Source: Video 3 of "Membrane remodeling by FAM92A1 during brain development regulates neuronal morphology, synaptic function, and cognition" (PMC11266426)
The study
The authors made mice lacking FAM92A1 and study the protein's role in brain, neurons and cell membranes. To examine endocytosis they grew primary fibroblasts from the ears of adult wild-type, heterozygous and homozygous knockout mice.

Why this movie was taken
It is the homozygous knockout (FAM92A1-/-) member of a set of three; Movies 1 and 2 show wild-type and heterozygous cells. Living fibroblasts on a glass-bottomed dish were incubated with 4 µM FM1-43, a fluorescent membrane dye used to follow endocytosis, for 7 min before time-lapse on a confocal microscope. Single panel, one frame every 30 s for 50 min, played at 7 frames per second. The first and last frames look like grey transmitted-light images; how, or whether, the dye signal is displayed is not stated. No clock or scale bar is visible in these frames.

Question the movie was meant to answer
Is FM1-43 taken up by fibroblasts without FAM92A1, and if so when and where in the cell?

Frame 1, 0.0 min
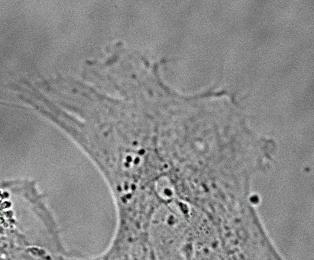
A fibroblast from a FAM92A1-/- mouse ear is spread thinly on the glass, and the experiment asks whether it can still take plasma membrane inside. In fibroblasts generally, patches of surface membrane bend inward, pinch off as vesicles, and pass through early endosomes toward recycling routes or lysosomes near the nucleus. BAR domain proteins such as FAM92A1 bind and curve membrane, so their loss could slow the bending or scission steps. FM1-43 inserts into the outer leaflet and crosses the bilayer poorly, so dye in internal puncta would report endocytosis.

The cell looks attached and intact. Its broad lamella ends in small irregular protrusions, probably ruffles, while smooth concave edges between adhesion sites suggest a cortex under tension. Straight striations in one arm are probably actin bundles. Organelles crowd around the pale nucleus, which holds a dark nucleolus-like body. Beside it, a rounded clear compartment encloses another dark body; it could be a vacuole, a nuclear lobe or a micronucleus. The sharp dark granules in two clusters may be lipid droplets or lysosomes.

The dye has already had 7 min to enter. In the wild-type and heterozygous movies of this set, FM1-43 is drawn over the transmitted-light image, so it should show here too. At this moment this cell carries only a trace of it at the nuclear edge and none over the lamella. The dark granules get their contrast from refractive index and cannot be counted as uptake.

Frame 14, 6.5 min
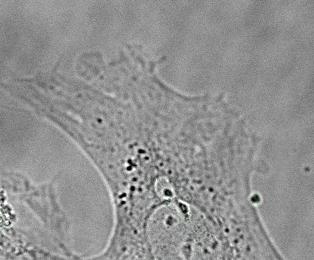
The knockout fibroblast keeps its cortex and organelles in motion, so losing FAM92A1 has not stopped actin-driven ruffling or granule transport. Small ruffles along the lamella rise and collapse within a minute or two, and one now forms a loop near the front. Such loops can close into macropinosomes, but no internalized vacuole is visible here. The neighbouring cell also spreads a thin, ruffled margin.

The perinuclear granules rearrange within their clusters. One dark granule, visible in the lamella by 4.5 min, moves farther from the nucleus by 5.5 min and then nearly stops, probably after a kinesin-driven run on microtubules. The clear compartment stays against the nucleus while the granules move, which favours a nuclear lobe or micronucleus over a mobile vacuole.

The FM1-43 tint steps up at 5.5 min at the nuclear boundary, but it does so at the same moment on the inert attached sphere, as the image sharpens. A focus change explains that joint step better than a burst of uptake, so uptake remains unproven.

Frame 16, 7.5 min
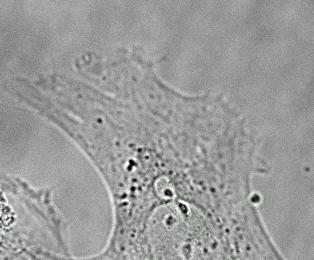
The ruffling membranes of both cells are now folding back, as happens when actin polymerization at a margin falls behind rearward flow and contraction. The neighbour shows this best: its thin, faint flap draws back over the minute and condenses into a darker, crumpled edge, probably a lamellipodium that lost its grip on the glass and lifted into a ruffle. In the knockout cell, the frontal loop has broken up into smaller curved folds with one or two ring-like profiles at its outer edge. These could be collapsing ruffle or small cups closing; none has moved inward as a vacuole, so macropinocytosis is not shown. A faint flap above the attached sphere has sharpened into a short spike.

The granules in the tightest perinuclear group shift against one another within 30 s without dispersing, while the lamella granule stays parked, possibly tethered. Still no distinct FM1-43 puncta appear, so dye uptake remains unresolved.

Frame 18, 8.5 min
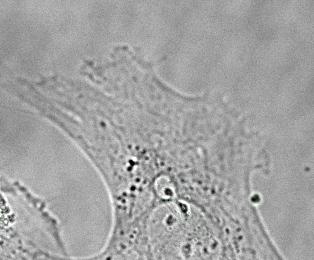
Protrusion and retraction are trading places along the knockout cell's edge, so its actin machinery can still restart locally after a fold collapses. The ring-like profiles at the front shrink into a jagged fold lying closer to the cell body. No vacuole travels inward from them, which favours collapsing ruffle over closed macropinocytic cups. Beside them, a rounded lobe gains a clear margin, and the spike above the attached sphere widens into a curved flap, probably as branched actin pushes the membrane out again. The neighbour's raised peak folds flat into a thick, beaded rim; a faint thread extending from it may be a retraction fibre still held on the glass.

Near the nucleus, two compact granule groups loosen into separate bodies, while the darkest trio shifts and then regains its arrangement, as in local jostling. The lamella granule, still until 8.0 min, slips slightly toward the nucleus, so any tether is loose or temporary. No distinct FM1-43 puncta appear.

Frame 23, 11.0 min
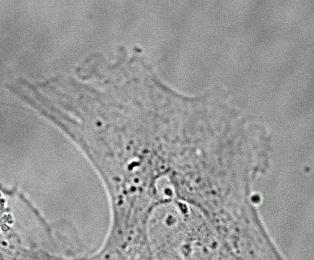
The neighbouring fibroblast completes a retraction and starts protruding again. Its beaded rim smooths and thins as it draws back toward the cell body until about 10.5 min, and by 11.0 min a faint thin flap reaches past it, probably new branched actin pushing out a lamellipodium. The knockout cell does the same locally: the flap above the attached sphere curls into a dense knob by 10.0 min, then the knob fades while a wider, scalloped sheet spreads beside it. The frontal folds become curled lobes. No vacuole is seen leaving any of these folds, so they still read as ruffles.

The darkest granule trio draws together by 9.5 min into one curved body, which turns and holds its shape from 10.0 min. This goes beyond the jostling I suggested earlier; tight docking or fusion could explain it, but touching granules may be unresolved. The lamella granule slips back, hops outward by 9.5 min, then parks, as in brief bidirectional motor transport. FM1-43 uptake remains undetermined.

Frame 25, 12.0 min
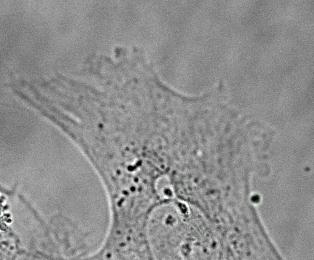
The cell edge runs through a fast protrude-and-fold cycle. Above the attached sphere, the knockout fibroblast pushes its scalloped margin into a broad, smooth-edged sheet by 11.5 min, and 30 s later the sheet has crumpled into curled folds and loops. Branched actin probably extended it faster than adhesions could anchor it, so it lifted and folded back. Loops like these could trap fluid, but none is seen sealing or moving inward. A short spike also appears at the end of the upper concave edge, and the neighbour's new flap enlarges and ruffles.

The curved dark body near the nucleus straightens and again shows separate lobes. That weakens fusion as an explanation and favours granules docked together, probably pulled into line by motors or a shared cytoskeletal track. The lamella granule drifts slowly toward the nucleus, compatible with rearward cytoplasmic flow or weak dynein pulling. No distinct FM1-43 puncta appear, so uptake is still unanswered.

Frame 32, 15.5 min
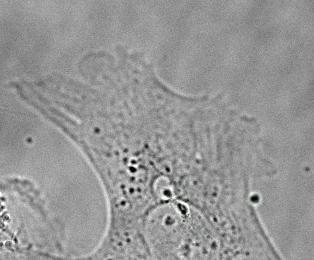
The knockout fibroblast's docked granules come apart, so their contact was reversible. The curved body keeps its outline until 13.0 min, is a compact notched body with a granule beside it at 14.0 min, and by 15.5 min has resolved into separate granules. This argues against completed fusion and fits motors pulling a loosely linked cluster apart. The lamella granule drifts inward until 14.0 min, then moves outward again. Rearward flow alone cannot explain that reversal, so opposing motors probably share it.

At the front, jagged folds give way to a rounded lobe that enlarges through 15.5 min, while the sheet above the attached sphere re-forms with a curled upper rim and sharper straight striations behind it, probably actin bundles. The neighbour's edge thickens into a dense fold by 13.0 min, then swells outward as a rounded, ruffled margin. The rounded lobe still sits at the edge, with no vacuole seen moving inward, and no distinct FM1-43 puncta appear.

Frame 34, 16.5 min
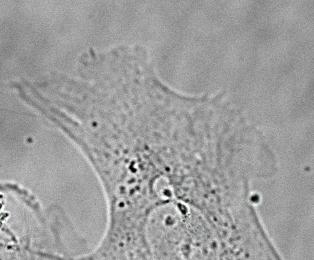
The knockout cells are remodelling their margins piece by piece, with collapse and new protrusion running side by side. The frontal lobe darkens at its outer edge by 16.0 min and shrinks to a small loop with a short dense fold by 16.5 min, while the margin beside it rounds outward. No vacuole moves inward, so this is probably a ruffle folding. Above the attached sphere, the curled rim disappears as the sheet becomes thinner and smoother-edged, as if pressed back against the glass. The striations behind it fade too, so some were probably transient folds rather than stable actin bundles. The neighbour's old margin condenses into a beaded rim as a thin new flap spreads beside it toward the knockout cell.

Near the nucleus, the separated granules join again into a curved body, supporting reversible docking. The lamella granule keeps moving outward, blurring briefly at 16.0 min, perhaps through a change in height. Still no distinct FM1-43 puncta appear.

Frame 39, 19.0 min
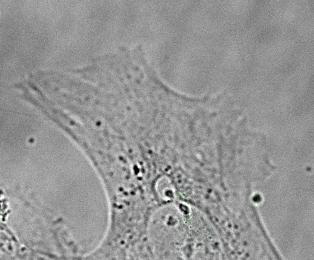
The knockout fibroblast is now in a retracting phase along much of its margin, as contraction outpaces new actin assembly. Its frontal loop vanishes by 17.5 min without a vacuole moving inward, supporting the ruffle reading. The rounded front then draws into a straighter edge with short points, probably where adhesions still hold while the membrane between them is pulled back. The sheet above the attached sphere stays smooth until 17.0 min, then turns jagged and tapers to a spike. The neighbour's beaded rim fades while small ruffles gather on its newer flap.

Near the nucleus, the curved granule body tightens into one dense body by 17.0 min with partners close beside it, so docking continues. The lamella granule nearly stalls after a small outward step.

A faint speckled tint at the nuclear edge extends beside the clear compartment by 18.5 min. Perinuclear endosomes could carry FM1-43 there, but it also overlies the nucleus and could be an image artefact, so uptake remains tentative.

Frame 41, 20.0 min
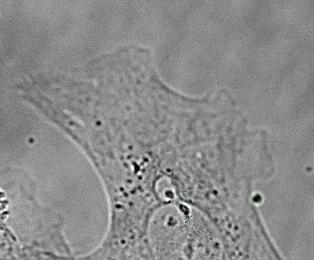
The knockout fibroblast switches from retraction back to protrusion along several parts of its margin within a minute, so the edge is cycling rather than withdrawing. The pointed front fills out into a thin, rounded lamellipodium, and the spike above the attached sphere broadens by 19.5 min into a wide sheet with a sharper rim by 20.0 min. A small lobe also grows at the end of the upper concave edge. Branched actin has probably restarted at these sites, with adhesions still holding nearby. The neighbour's ruffles draw into a pointed edge while a faint new flap spreads farther along.

Near the nucleus, the docked dense body becomes angular as other granules gather around it, and one granule beyond the nuclear edge steps outward. The lamella granule stays parked.

The faint tint beside the clear compartment persists at 19.5 min but weakens by 20.0 min instead of building into puncta, so it still gives no secure evidence of FM1-43 uptake.

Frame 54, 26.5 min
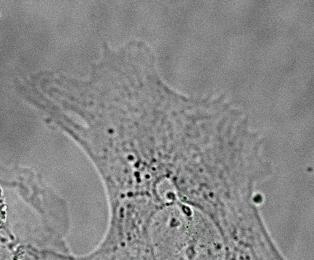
The knockout fibroblast sorts its perinuclear granules into lines. A short chain beside the clear compartment at 21.0 min becomes a straight row by 24.5 min, and a second row stands nearly at right angles to it by 26.5 min. The granules are probably held on shared microtubules, although other cytoskeletal fibres could guide them. The docked dense body also opens into separate granules. The lamella granule, parked until 23.0 min, jumps about a third of the nuclear width toward the nucleus by 23.5 min. It then shuttles back and forth, smearing at 24.5 and 25.0 min as a moving body would, and works outward by 26.0 min. That is a fast inward run, probably dynein-driven, followed by a tug between opposing motors.

The sheet above the attached sphere is smooth at 21.0 min, then turns jagged as folds spread along the upper concave edge. A narrow clear slit in the side arm begins to widen at about 25 min. The neighbour raises a curled, refractile fold beside its granules from 23.5 to 25.5 min, probably a dorsal ruffle, and its margin spreads a broad flap by 26.0 min.

The FM1-43 tint returns by 22.0 min as a patch where the clear compartment meets the nucleus and stays through 26.5 min. The attached sphere brightens in the same minutes, so much of this rise is probably focus rather than uptake.

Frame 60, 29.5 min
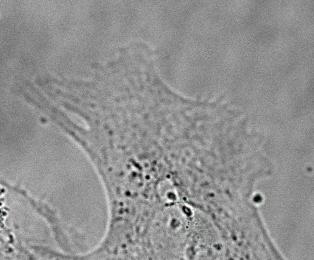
The neighbouring fibroblast loses its broad flap in about two minutes: the sheet crumples by 27.0 min, condenses into dense folds by 28.0 min, then draws back to a smoother, narrower margin. A lamellipodium that lost its hold on the glass and was carried rearward by actin flow would do this. No vacuole is seen leaving the folds. The knockout cell's front ruffles and flattens again, while its jagged side margin becomes a rounded thin sheet.

Both perinuclear rows break up. The one beside the clear compartment loses its line by 28.0 min, so any shared track held those granules only briefly, and other granules align into a short rod by 29.5 min. The lamella granule hops outward by 27.0 min and parks, then turns faint at 29.5 min. The nuclear outline also softens, so a focus change could explain that fading.

The FM1-43 patch beside the clear compartment fades by 27.5 min and stays low, while the speckle over the nucleus weakens more slowly and persists. The attached sphere dims over the same minutes, again pointing to focus, and no moving puncta resolve, so uptake remains unproven.

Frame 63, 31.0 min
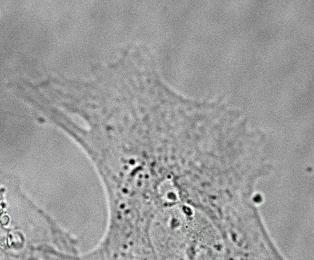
The neighbouring fibroblast forms ring-like bodies among its granules. A small, sharply rimmed ring stands out at 30.5 min, and beside it a short curl opens into a larger ring of two facing arcs enclosing dark material by 31.0 min. The small ring could be a swollen endolysosome. The larger one arises from a curl within 30 s and lies where this cell raised a curled fold at about 24 min, so it is more probably a dorsal ruffle curling into a cup than a vacuole drifting into focus. In other cells, ring-shaped dorsal ruffles are precursors of macropinosomes (PMC5481797), and in fibroblasts they can recur in cycles (PMC4289068). No inward-moving vacuole shows that this one sealed. The neighbour's folded margin thins, while its tip forms a denser point beside the knockout cell.

Near the knockout nucleus, the short granule rod holds until 30.0 min, separates into distinct granules by 30.5 min, and a curved rod lying almost crosswise appears by 31.0 min. Such rapid regrouping fits loosely docked granules pulled by motors along different tracks. The lamella granule steps outward by 30.0 min, then parks; its later fading is probably focus.

The front sheet rounds outward at 30.0 min, then becomes beaded and ragged. The nuclear speckle persists without moving puncta, so FM1-43 uptake remains unproven.

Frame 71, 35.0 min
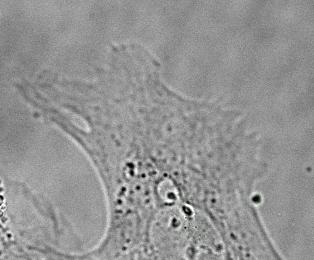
The knockout fibroblast rebuilds its leading edge while its neighbour reshapes a loosely held one. The knockout front gathers into a narrow rounded lobe by 32.5 min, turns pointed, then broadens by 35.0 min into a thin sheet with dense corner points, probably new branched actin spreading between small folds or adhesions. Its side margin stays jagged. The neighbour's straight edge gives way to a ragged flap by 33.0 min, and a dense fold crosses that flap by 35.0 min, as expected when a sheet lifts and is drawn back.

The neighbour's ring-like bodies are gone by 32.5 min, before their fate can be followed; they may have collapsed or moved out of focus.

Near the knockout nucleus, the curved rod becomes two nearly parallel rods at 31.5 min, separates by 32.5 min, hooks at 33.0 min and then compacts, again fitting reversible docking. The lamella granule stays parked only until 32.5 min. It then inches toward the nucleus, slips back at 34.5 min, and is a faint streak pointing inward at 35.0 min, as if caught moving. The nuclear speckle persists without moving puncta, so FM1-43 uptake remains unproven.

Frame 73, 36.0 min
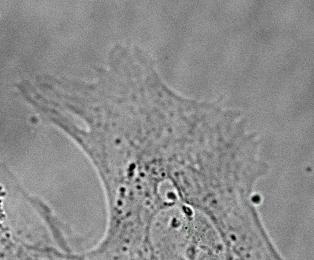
The knockout fibroblast's leading sheet fails to hold its spread position. Its dense corner points disappear by 35.5 min, and by 36.0 min the margin has narrowed into faint curled folds, probably because adhesions let go and actin flow carried the edge back. No vacuole leaves these folds. In the neighbour, the dense fold lengthens and straightens into a band reaching down to the knockout cell's concave edge. The flap's outer part draws back to meet it, consistent with contraction gathering loose membrane into a taut margin.

The lamella granule is a sharp body again by 35.5 min, but closer to the nucleus, at the inner end of the streak it left 30 s before, and it pauses there at 36.0 min. A short inward transport step fits this better than a change of focus alone. Near the nucleus, the curved granule body becomes an upright stack and then tilts, which is docked granules pivoting rather than fusing. The nuclear speckle stays in place with no moving puncta, so FM1-43 uptake remains unproven.

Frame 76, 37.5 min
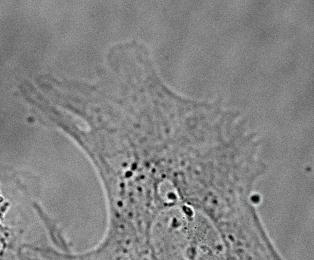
The knockout fibroblast has carried its lamella granule the rest of the way to the nucleus. From its pause, the granule starts inward as a faint body by 36.5 min, covers most of the distance in the next 30 s, and by 37.5 min sits beside the dark pair at the edge of the perinuclear cluster. This burst is far faster than its slow drifts, so a dynein-driven run on a microtubule explains it better than rearward flow. That would be retrograde traffic working without FAM92A1, although the granule's identity is unknown. The docked stack it joins tilts into a diagonal rod at 36.5 min, then splits into two distinct granules.

At the front, the curled folds open into a smooth, rounded lobe by 37.0 min, probably renewed branched-actin protrusion. The neighbour's band loses its long thread and shortens to a tapered spike, as if an attachment had released, while a very faint flap spreads beyond it. The nuclear speckle stays put without moving puncta, so FM1-43 uptake remains unproven.

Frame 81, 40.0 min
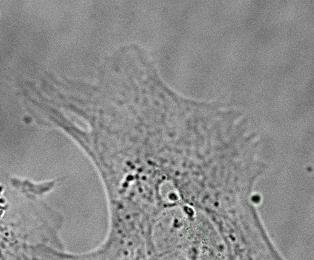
The neighbouring fibroblast swaps one edge for another. Its tapered spike thins to a faint line by 38.0 min and is lost as a broad, thin flap spreads toward the knockout cell's concave edge. From 39.0 min, a fold appears across the far margin of that flap, darkening into a dense, curled crest by 40.0 min, while the flap beside it stays thin with an angular outline. Branched actin probably pushed out the sheet, and only its poorly anchored part then lifted. No vacuole leaves the crest. The knockout front, by contrast, holds its rounded lobe with little net advance.

Near the knockout nucleus, the dark pair separates by 39.0 min, and a granule from nearer the nucleus closes in on the larger member, ending against it in a short slanted row. Docking partners are therefore exchanged, probably by motor pulling. A lone granule farther down, sharp until 39.5 min, nearly vanishes 30 s later, by a focus change or a fast run. The nuclear speckle forms no moving puncta, so FM1-43 uptake remains unproven.

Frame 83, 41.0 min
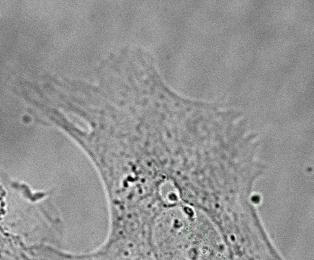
The neighbouring fibroblast is now pulling in the sheet it has just extended. Its double-layered crest closes into one dense fold by 40.5 min, then kinks and shortens toward the cell body by 41.0 min. The thin flap beside it holds its outline until 40.5 min, then shrinks to a narrow strip with a dense tip, so the part that seemed better anchored has probably lost adhesion too. No vacuole leaves either fold. The knockout front also gives up its smooth lobe, which becomes faint, ragged and slightly withdrawn by 41.0 min.

In the knockout cell's perinuclear cluster, the large granule regains contact with its lower partner, forming a zigzag body, while granules above regroup into an upright chain; docking remains reversible. A dark body appears at the inner end of the clear oval slit by 41.0 min, through a fast run or a change of focus. The nuclear speckle still yields no moving puncta, so FM1-43 uptake remains unproven.

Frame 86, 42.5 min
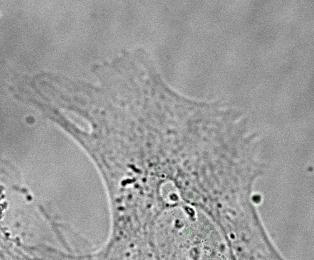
The neighbouring fibroblast exchanges a collapsing ruffle for new spread membrane. Its kinked dense fold holds until 41.5 min, then thins within 30 s, leaving a short strand and a compact dark body by 42.5 min, as if the raised membrane had flattened or been drawn back. The narrow strip beside it lengthens into a long straight band with faint membrane beyond, so its earlier shrinkage was brief; branched actin has probably restarted there. The knockout front also recovers, spreading a thin, scalloped margin, while membrane along its side arm outlines an elongated loop. This loop is probably a fold, since no vacuole is seen leaving it.

Near the knockout nucleus, the zigzag granules curve together by 41.5 min and straighten into a rod by 42.0 min. Two granules above pair into a second rod at an angle to it, and both rods persist, fitting docking along differently oriented tracks. The FM1-43 tint over the nucleus and beside the clear compartment strengthens steadily from 41.0 to 42.5 min, while the attached sphere stays level. That could be slow perinuclear accumulation, but the image is sharpening too and no puncta move inward, so uptake remains unproven.

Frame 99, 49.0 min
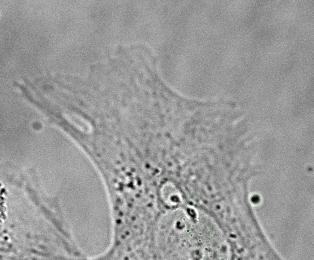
The knockout fibroblast's two granule rods lose their form, so even persistent docking is reversible. The upper rod rounds up at 44.5 min, lengthens again by 45.0 min, stands upright at 46.0 min and is compact by 47.5 min. The lower one stays compact, changing shape until 48.0 min, and by 49.0 min both sites have opened into a loose group of small granules. Motors probably pulled linked granules apart, although tilting out of focus could add to the change.

The side arm's elongated loop flattens away without releasing a vacuole, which supports the fold reading, and the arm tapers to a dense-edged point, probably tensed actin ending at an adhesion. The front spreads into a smoother lobe. The neighbour repeats its cycle: its edge condenses into a short fold by 46.0 min, re-spreads as a faint flap by 48.0 min, then forms a straight dense band.

The FM1-43 tint reaches its widest extent at 43.5 to 45.0 min, over the nucleus and the small granules bordering the clear compartment. It then fades by half beside that compartment but only slightly over the nucleus. The attached sphere and image sharpness peak too, so focus contributes, but the nuclear tint stays higher than before at the sphere's usual brightness. That allows weak perinuclear labelling nearly an hour after dye addition, without showing its entry.

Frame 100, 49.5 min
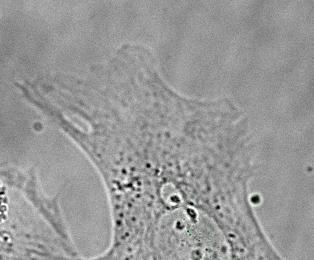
The neighbouring fibroblast opens its tense edge back into a ruffled sheet within 30 s. The straight dense band gives way to a broader, angular flap with two or three pointed tips and concave membrane between them. Branched actin probably pushed the membrane out, with the points marking small ruffles or sites still held on the glass. The knockout cell also keeps protruding: its front lobe gains a smoother, more continuous rim, and the narrow spike at the end of the upper concave edge broadens into a small thin sheet. No vacuole leaves either margin.

Near the knockout nucleus, the loosened granules are already regrouping. An upper granule is no longer in its place, and a short branched chain forms just below, which it probably joined. Docking therefore restarts as quickly as it ends. The nuclear speckle stays put without moving puncta, so FM1-43 uptake remains unproven.

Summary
Fibroblast edges balance branched-actin protrusion against adhesion, rearward flow and contraction, while motors move organelles inside. Without FAM92A1, both activities persist for the full 49.5 min. The knockout cell's front is folded at 0 min, jagged at 12.0 and 26.5 min, and a smooth lobe at 37.5 and 49.5 min. Its concave sides stay taut, so protrusion is local and the cell travels little. The neighbour repeatedly spreads and loses flaps, notably at 25.5–28.0 and 38.0–41.0 min, and raises curled folds, probably dorsal ruffles, beside its granules at about 24 and 31 min. No ruffle was seen releasing a vacuole.

Near the nucleus, dark granules dock, form rods or rows and separate: a curved body at 10.0 min, lines at 24.5–26.5 min, and rods at 42.0 min that had opened by 49.0 min. One lamella granule moved both ways, made a fast inward run at 23.0–23.5 min, worked back out, then stepped inward from 34.5 min and ran to the perinuclear cluster by 37.5 min, probably by dynein. These movements are compatible with working motors, although granule identity is unknown.

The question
As displayed, the knockout cell shows at most a weak FM1-43 signal, and the movie does not demonstrate uptake. The dye channel is shown: in the wild-type movie, signal appears within about 2 min on membranes and as bright bodies and keeps rising, and in the heterozygous movie perinuclear signal is present from the start and about doubles. In the knockout, no signal appears over the front lamella in any frame. A faint speckled tint lies over the nucleus and beside the clear compartment from 0 min, stronger at 5.5–8.5, 22.0–26.0 and after 40 min. Much of this waxing and waning follows image sharpness and is shared by the inert attached sphere. At equal sphere brightness the tint over the nucleus still roughly doubles from 5–11 min to 44–49.5 min, so slow, weak perinuclear labelling is possible. No puncta arise at the edge and move inward.

Reduced uptake without FAM92A1 is therefore suggested but not measured: display scaling may differ among the movies, focus drifts, the wild-type background also brightens, and each genotype is one field. FM1-43 can also enter some sensory neurons through mechanosensitive channels (PMC1779769), so even clear signal would need an endocytosis block as a control.

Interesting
First, the lamella granule's fast inward run crosses about a third of the nuclear width in 30 s, between long pauses. The jump is clear, the motor a guess. Faster imaging with a lysosome or lipid-droplet marker and microtubule disruption, compared across genotypes, would test it. The perinuclear granules themselves regroup constantly, but the number of bodies detectable there does not rise between start and end.

Second, the clear compartment with its dark body stays against the nucleus as both shift slightly. A nuclear lobe or micronucleus is likelier than a mobile vacuole, with moderate confidence. DNA and lamin staining, scored across genotypes, would show whether it relates to FAM92A1 loss.

Third, a narrow bright streak in the side arm keeps its width until about 22.5 min, begins to open at 25 min, is about twice as wide by 32.5 min, and remains a clear oval slit at 49.5 min. It could be an opening through the thin lamella, a vacuole or separating actin bundles. The widening is clear, its nature unknown. Membrane and F-actin imaging in three dimensions would distinguish these.

